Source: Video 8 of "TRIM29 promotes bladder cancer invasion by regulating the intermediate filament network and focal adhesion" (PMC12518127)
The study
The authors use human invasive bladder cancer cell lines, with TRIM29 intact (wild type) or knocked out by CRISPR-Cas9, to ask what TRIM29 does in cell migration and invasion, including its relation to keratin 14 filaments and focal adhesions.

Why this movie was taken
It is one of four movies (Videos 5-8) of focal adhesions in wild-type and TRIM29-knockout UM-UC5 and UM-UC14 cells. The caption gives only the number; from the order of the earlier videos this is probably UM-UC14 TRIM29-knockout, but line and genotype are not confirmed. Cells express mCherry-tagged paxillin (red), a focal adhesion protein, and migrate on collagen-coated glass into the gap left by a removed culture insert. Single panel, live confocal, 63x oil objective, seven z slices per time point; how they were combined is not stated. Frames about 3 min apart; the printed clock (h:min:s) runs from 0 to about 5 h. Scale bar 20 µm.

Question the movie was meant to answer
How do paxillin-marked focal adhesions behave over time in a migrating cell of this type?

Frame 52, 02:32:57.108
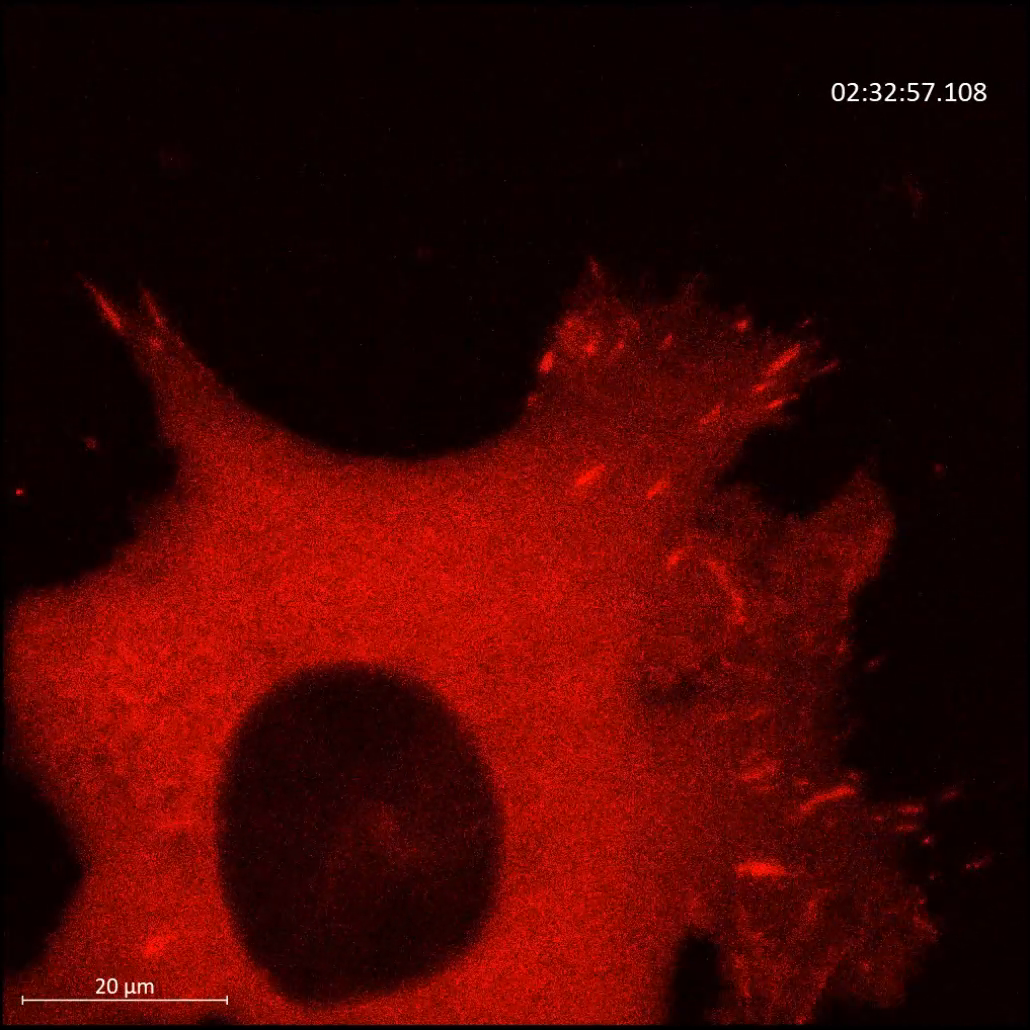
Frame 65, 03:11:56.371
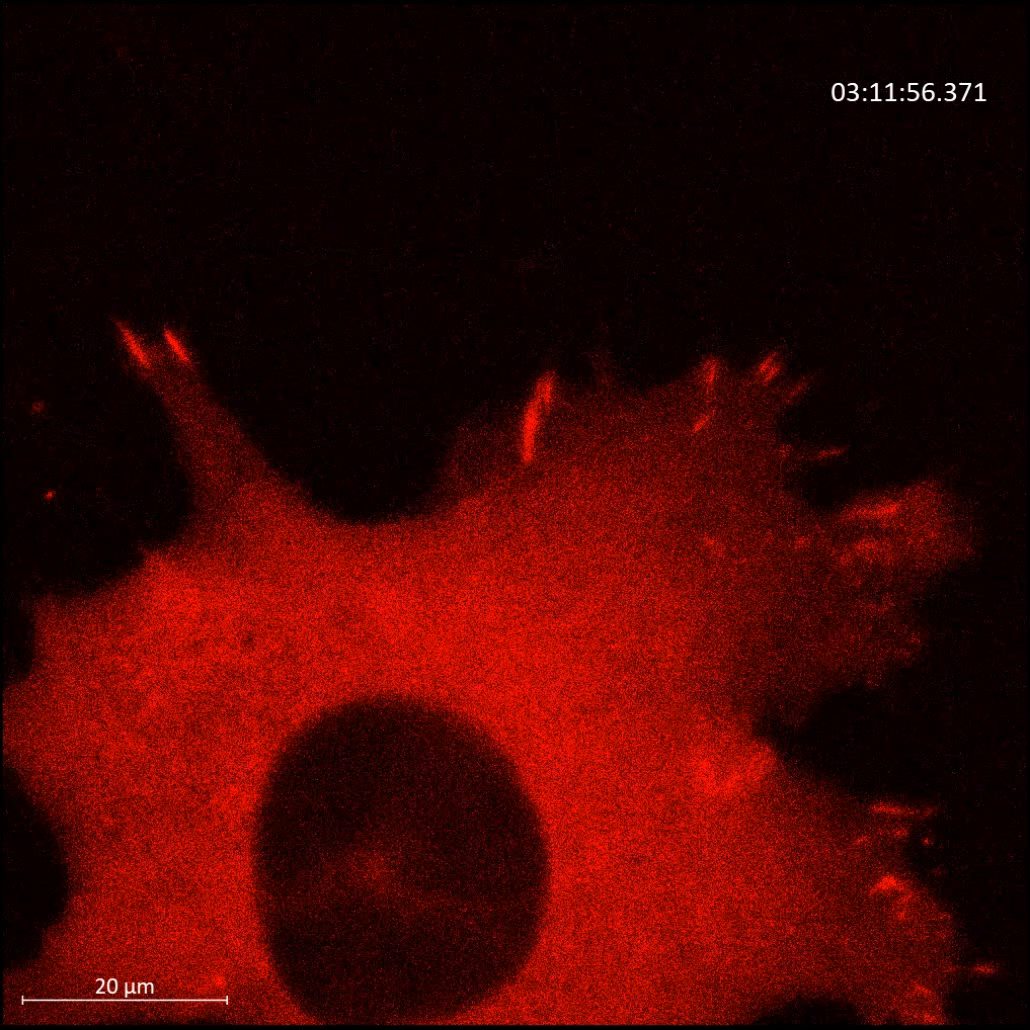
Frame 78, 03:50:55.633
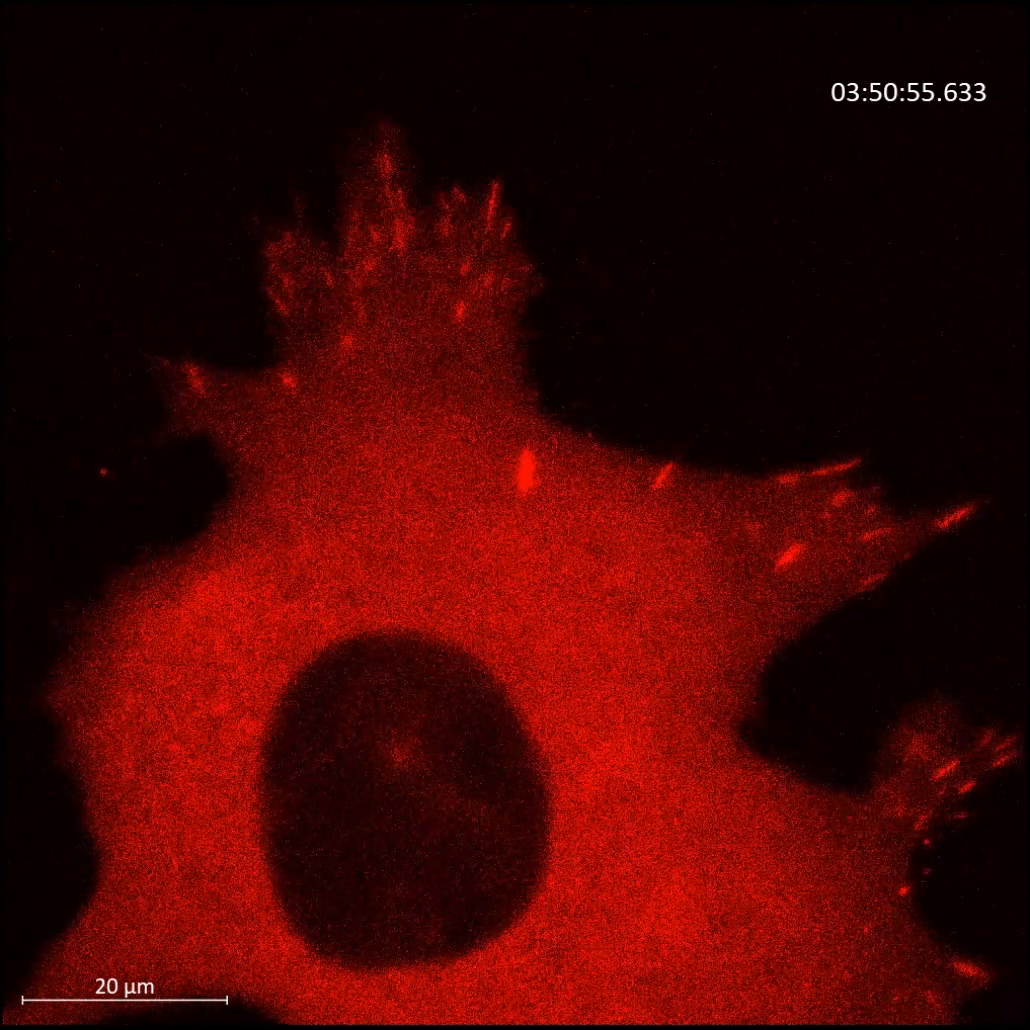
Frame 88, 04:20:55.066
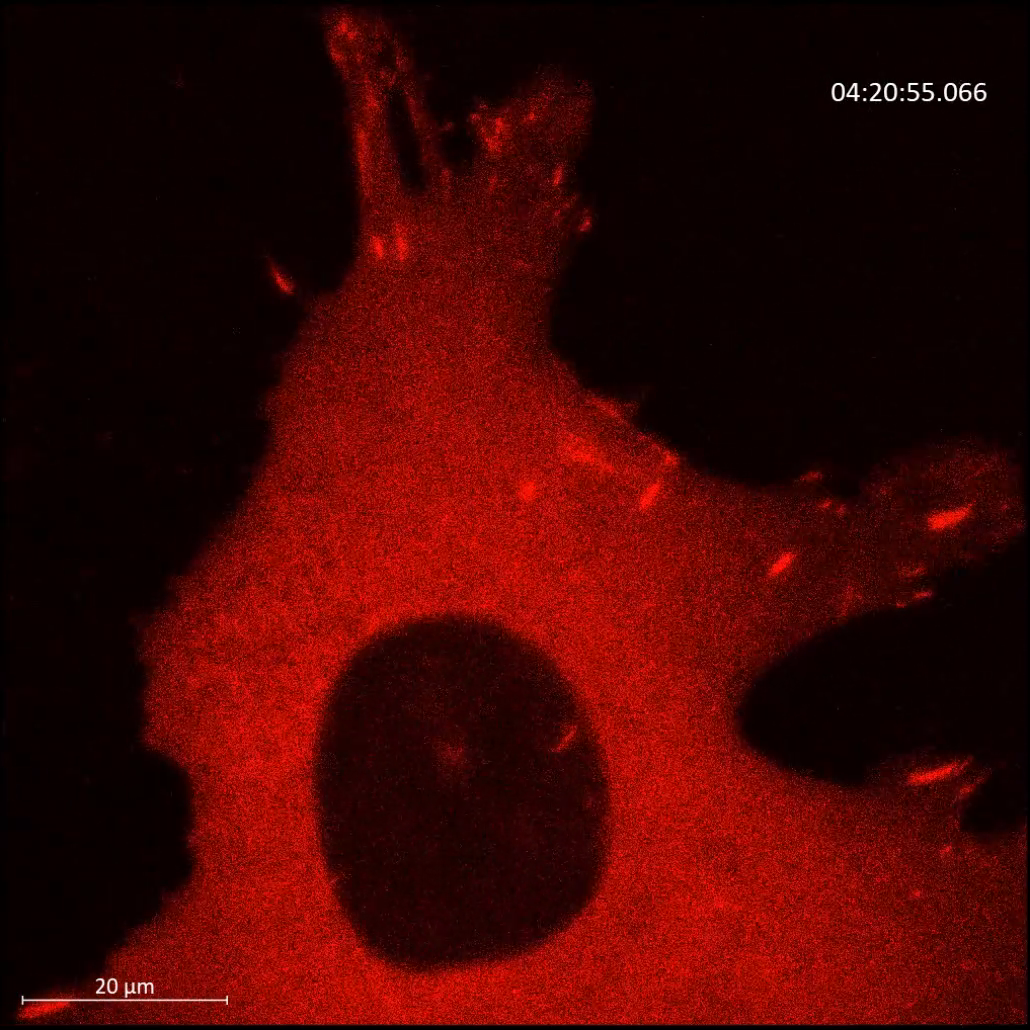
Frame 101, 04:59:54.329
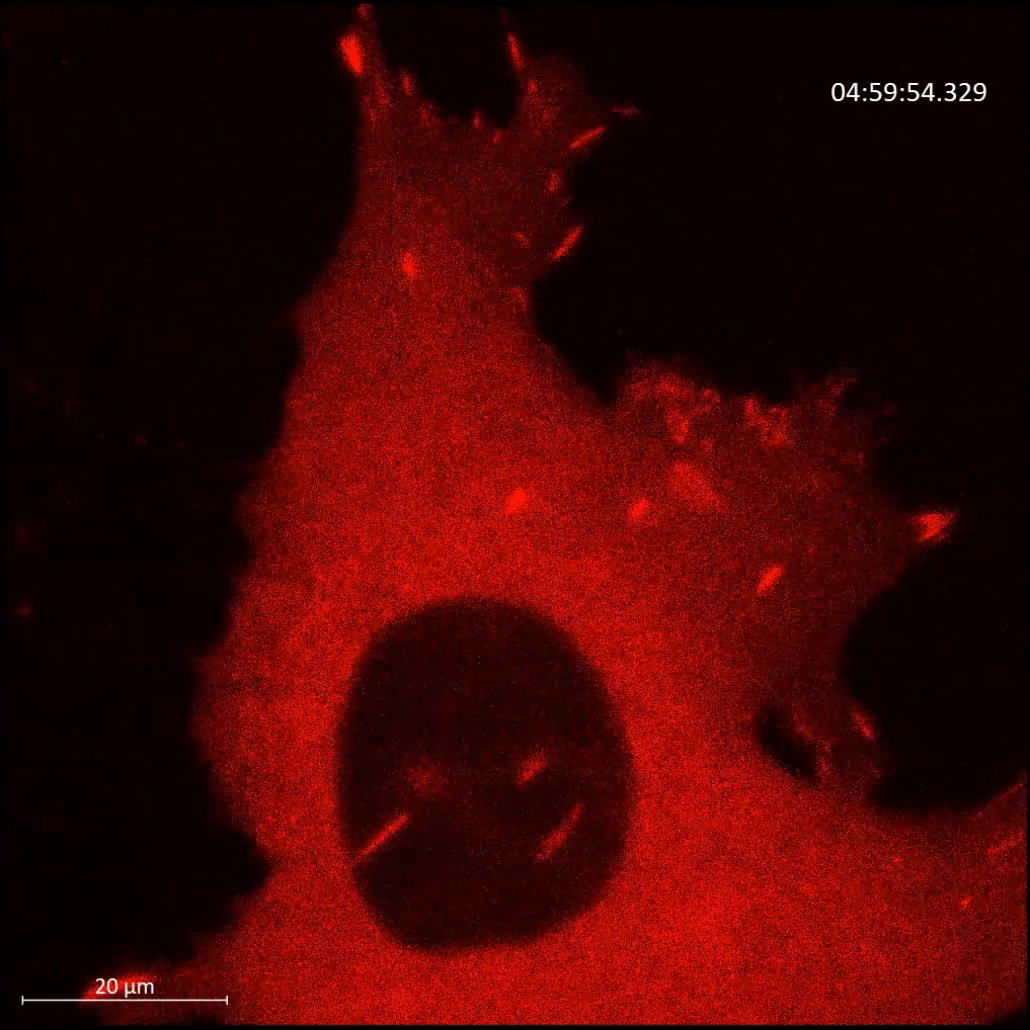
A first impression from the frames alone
Parallel paxillin streaks under the nuclear outline converge from opposite sides. Seen: three roughly parallel streaks appear at opposite edges of the nuclear outline and shift inward by about 3-5 µm while the nucleus makes a net move of about 3 µm. The tail-side streak crosses the nuclear boundary without a break, which fits a structure below the nucleus. Established: adhesions can slide under actomyosin tension, and adhesions do form under cell bodies. Inference: two ends of ventral stress fibres shorten beneath the nucleus, possibly compressing or positioning it. Cytoplasm-filled grooves in the nuclear underside remain possible. The cell may have many such adhesions that are visible only where bright cytoplasmic paxillin is displaced.

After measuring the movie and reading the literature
Adhesion-like plaques lengthen inward beneath the nucleus
In the last 45 minutes of the movie, three streaks in one cell appear inside the outline of the nucleus and lengthen or slide toward its middle from opposite sides; they are most likely ordinary adhesion sites on the glass below, visible because the dark nucleus pushes the bright cytoplasm aside.

The depth of the streaks, and whether they carry integrin or actin, cannot be tested here: the z slices are merged and only paxillin is labelled. What follows is 3 streaks in 1 cell.

A crawling cell grips the glass through adhesion plaques, which paxillin marks. Bright soluble paxillin hides most of the cell's underside, but the nucleus is dark and acts as a window. From frame 86 three roughly parallel streaks appear in it. Earlier segmented frames show none, apart from false hits on a diffuse spot.

'Shifting inward' needs refining. Streak A slides 4.5 µm along its own axis. Streak B mainly grows, from 1.2 to 10.6 µm² in 27 minutes while wholly inside the outline, its outer tip almost fixed. Streak C lengthens from the tail side, then stops.

Adhesions beneath the nucleus are the best reading. A moves against the net nuclear movement, A and B are isolated from the cytoplasm, and in 2 of 3 other paxillin movies, one cell each, visible plaques come to lie under a nucleus. One test went partly against this: C outshines the cytoplasm just outside the rim in only 4 of 12 frames, so cytoplasm-filled grooves stay possible. Whether B assembled there or was partly unveiled by the passing nucleus is likely but not certain.

Inward movement is not special to the nucleus: 19 of 20 unselected bright spots elsewhere in the cell also move toward it, and one moves outward. Some of those are as fast as the streaks. The proposed mechanism of two ends of shortening fibres goes further than the data. C's axis misses A by 5.8 µm and B by 12.6 µm; separate fibres are possible. Nuclear area is unchanged overall, and nuclear positioning is untested. No other movie showed convergence from opposite sides.

The paper reports enlarging adhesions moving toward the posterior and plots turnover without location (Fig. 6). Fixed images show spots at some nuclei without comment. Better-labelled work already shows stress fibres with growing adhesions forming mainly under the moving nucleus of U2OS cells (PMC7877910), and force-driven centripetal sliding is known (PMC11217342). What is left is one bladder cancer cell with larger plaques.

Verdict: a real observation, a partly supported mechanism, a known behaviour. A possible caution (inference) is that adhesions under the cell body are mostly hidden in such movies, so turnover samples may favour the periphery. Line and genotype are unconfirmed; nothing here bears on TRIM29.

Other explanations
1. Cytoplasm-filled grooves in the nuclear underside (about 13%, raised after). For: A and B peaks (143-202) are near cytoplasm (about 175); C is no brighter than rim controls in 8 of 12 frames. Against: C above controls in frames 94-97; A and B isolated islands; A's movement opposite to the nuclear outline; adhesions visible outside nuclei come to underlie them in 2 other movies.
2. Unveiling of adhesions already there as the nucleus passes, a variant of the leading reading (about 35% for B; about even for A and C). For: the nuclear edge swept over the A and B sites at frames 85-86; C is uncovered as the nucleus withdraws; shown in Video 6. Against: no plaque seen at the A or B sites in frames 80-85 (weak, cytoplasm can hide it); B and A grow when already inside.
3. Dorsal (apical-cap) or intranuclear structure, or nuclear rolling (about 6%). For: the perinuclear spot moves like A and B, and C the opposite way. Against: plaque shape and growth. Not excluded without z.
4. Focus or display artefact (about 3%). Nuclear background rises 39 to 50 late on, after the streaks begin; discrete oriented objects argue against it.

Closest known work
PMC7877910 (eLife 2021, opened in passages): in migrating U2OS and MEF cells, thin cortical stress fibres form de novo on the ventral cortex, about 80% beneath the nucleus in U2OS (n = 101, 19 cells), followed by growth of nascent adhesions at both ends; TIRF with paxillin, actin and histone. Same: paxillin adhesions arising under a migrating nucleus. Differs: U2OS and MEF, mostly fibronectin; here a bladder cancer cell on collagen, larger plaques (to 7 µm, 10 µm²), no actin marker, streaks not on one line. Left as new: only the cell type and plaque size, in one cell.
PMC11217342 (opened in passages): actomyosin force makes adhesions slide centripetally and disassemble; triggered by optogenetics, not said to be sub-nuclear in the passages read.
PMC5694213 (opened in passages): FAK and Rho-kinase control central adhesions in fibroblasts.
PMC8007706 (abstract only): inward-sliding adhesions with altered paxillin binding.

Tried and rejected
Single shared stress fibre: rejected by axis offsets. A carried by nuclear translation: rejected. Sustained compression: no area change. C brighter than cytoplasm outside the rim as proof of enrichment: weakened, 4 of 12 frames. Hand-chosen inward plaques replaced by an unselected list, 19 of 20 inward; the fitted convergence point of a check lies above the streaks and A and B do not head to it. Phase-correlation drift test not usable; some tracks in a check are clock or scale-bar marks. Automatic detection in other movies failed its positive control. Automatic tracks in Videos 6 and 7 mix neighbouring plaques and serve only beside the images.

